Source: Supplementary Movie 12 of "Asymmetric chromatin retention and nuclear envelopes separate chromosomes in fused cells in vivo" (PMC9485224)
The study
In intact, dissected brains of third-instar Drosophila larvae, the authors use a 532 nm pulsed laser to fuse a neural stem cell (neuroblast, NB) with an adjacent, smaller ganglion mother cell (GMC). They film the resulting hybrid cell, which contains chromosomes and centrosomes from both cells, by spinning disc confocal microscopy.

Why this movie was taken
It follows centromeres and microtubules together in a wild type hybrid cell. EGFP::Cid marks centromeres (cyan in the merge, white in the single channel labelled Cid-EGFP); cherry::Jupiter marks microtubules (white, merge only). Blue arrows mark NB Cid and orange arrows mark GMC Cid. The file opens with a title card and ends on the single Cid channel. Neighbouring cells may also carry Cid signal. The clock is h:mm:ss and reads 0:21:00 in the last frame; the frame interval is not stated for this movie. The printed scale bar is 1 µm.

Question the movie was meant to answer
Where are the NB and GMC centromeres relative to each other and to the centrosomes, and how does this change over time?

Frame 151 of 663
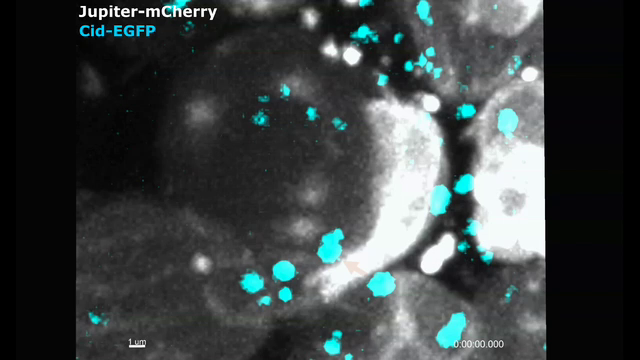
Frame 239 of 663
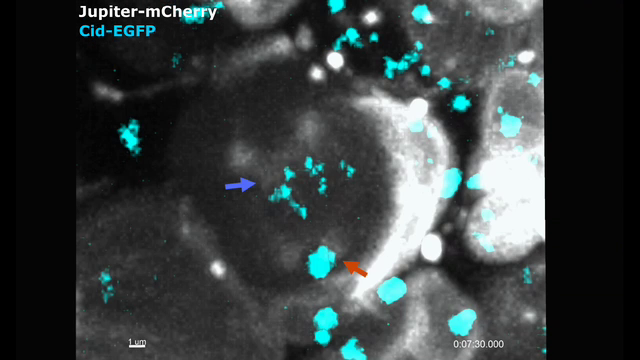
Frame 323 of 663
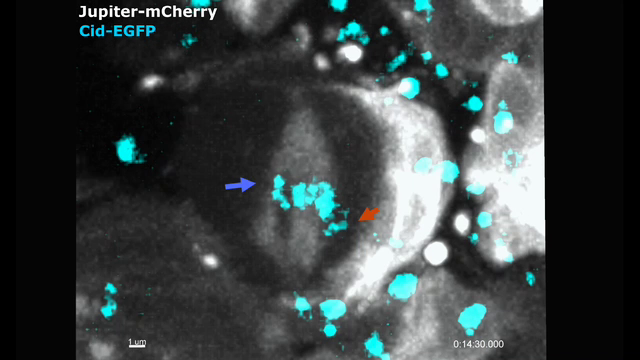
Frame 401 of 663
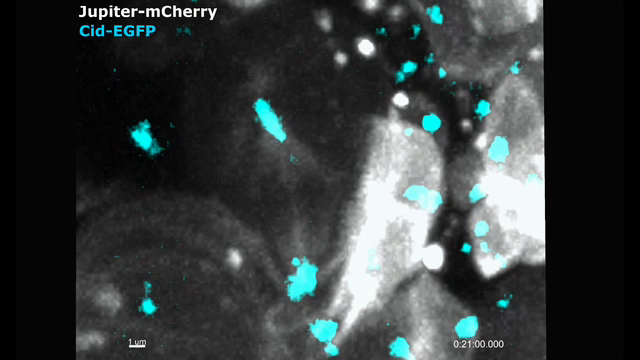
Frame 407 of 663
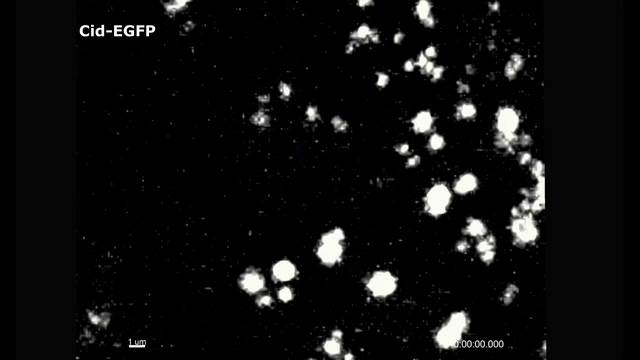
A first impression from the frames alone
The line joining the parental centromere sets turns from nearly along the future spindle axis to across it. Seen: at 0:00 the NB-to-GMC line lies close to the direction of later chromosome separation. By 14:00 it is oblique, and by 17:00 to 19:00 the sets are labelled at opposite ends of a plate roughly perpendicular to that direction. The GMC cluster does not simply approach the NB set head-on: between about 9:30 and 11:00 it shifts roughly 1.5 to 2 µm sideways and sits on the flank of the tapered spindle, then enters the plate from there. Inference: this side entry turns parental separation along the spindle into side-by-side separation, so both anaphase groups could inherit both sets without mixing. The notes record the separation and the plate turning, but not this overall change of geometry. It may be simple biorientation of an off-axis set, or rotation partly out of the plane.

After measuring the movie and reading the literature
Two chromosome sets stack, then line up abreast
In one filmed fly stem cell fused with its small daughter, the two parental chromosome sets start one above the other along the future division axis and end in one plate across it, a change that the paper's own figures already largely show.

What could not be tested comes first: there are no z data and no origin labels, so tilt, mixing at the plate and any causal role of side entry stay open. Angles were measured in 1 of 1 Cid-labelled wild type hybrid.

That cell begins with neuroblast (NB) centromeres under two apical asters and a compact, bright ganglion mother cell (GMC) cluster beside two basal asters. Anaphase groups later separate 6-12° from image vertical. Against a 7° axis the NB-to-GMC line deviates 9±3° at 0-5 min and 41±4° at 12-13.5 min. The sets then touch. The plate as a whole reaches 80-86° from vertical at 16-17 min and falls back to about 70° by 18.5 min. The turn to oblique is therefore tracked; the turn to fully across rests on the plate and the authors' arrows, while Fig. 5a outlines that plate as indistinguishable.

Up to 13.5 min the NB set descends 5.0 µm and the GMC set shifts under 1 µm net; the GMC set then rises into the plate. Whether axial collapse or lateral change contributes more depends on the axis: axial dominates for 2° and 7°, lateral for 12°. The sideways GMC step is real (+1.8 µm, 9.5-11 min, drift corrected) but reverses by 13 min and follows a similar earlier excursion. The cluster does sit on the spindle flank before joining the plate.

One aster, labelled endogenous in the paper's tracks, swings down the left side, and a short second half-spindle appears beside the GMC set. I infer that the sets biorient on neighbouring spindle halves that become parallel, so stacked sets end abreast. Whole-cell rotation is unlikely, as surroundings shift at most 5 px.

Of 5 other movies opened, 1 shows the change clearly: in Movie 4, by eye, GMC chromatin climbs the flank and lines up on its own small spindle beside an NB plate already formed. There the GMC set does the moving, unlike Movie 12, which keeps side entry alive as a rival. Movie 3 is partial, Movie 15 starts late, Movie 5 has no chromatin marker and cnb RNAi Movie 13 is marked merged.

The paper essentially contains this: Fig. 1 schematics, Fig. 2 spindle angles, Fig. 5a tracks of this cell, Supplementary Fig. 5 and a Discussion sentence on spindle realignment, with the basal position of GMCs noted. Parallel alignment of parental spindles is known in zygotes (PMC8563290). What remains is a one-cell time course of the angle.

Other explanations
1. Side entry of the GMC set as the main cause of the side-by-side order (about 15%). For: flank position in Movie 12 and a flank climb in Movie 4, 2 of 2 wild type hybrids seen approaching with spindle visible. Against: in Movie 12 the 1.8 µm step reverses by 13.0 min and was one of two, and NB moves most. Not tested causally.

2. Whole-cell rotation or tilt (about 7%). Against: surroundings shift at most 5 px and the GMC set stays basal while NB moves. Tilt cannot be excluded in a flat rendering; the 3D test cannot be run.

3. Segmentation, drift or neighbour contamination (about 3%). Against: the change far exceeds the 3-5° scatter, and the merge shows the same positions.

4. Mixing at the plate, so that the final perpendicular state is only labelled, not seen: open for the last part. Fig. 5a outlines the plate at its 20:00 (about movie 17:00) as indistinguishable Cid, against the movie's separate arrows.

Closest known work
PMC9485224 (source, opened): same cell and same stacked-to-abreast change, in tracks and schematics, attributed to spindle realignment. Left over: a time course of the NB-GMC angle and the transient GMC side excursions, in one cell.

PMC8563290 (opened, passages): nearest independent paper. In bovine zygotes, and mouse zygotes as summarised there, two parental spindles align their axes in parallel; in mouse the sets then segregate in parallel. Differs in cell type and in largely self-organised spindles.

PMC9528162, PMC12239628 (abstracts only, not opened): related parental-genome arrangement, not this geometry.

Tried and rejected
PCA of the microtubule channel for the spindle axis was unreliable (-13 to 54°, the blob caught half-spindles); the anaphase axis with a 2-12° range was used. A neighbouring Cid cluster as drift fiducial was rejected because it moves itself. Separate tracking stopped at 13.5 min as the sets touch. My first wording, that axial collapse mainly makes the turn, was narrowed because it fails at a 12° axis. Movie 4 was judged by eye. 3D tracking, many-cell angles and photoconversion could not be run.

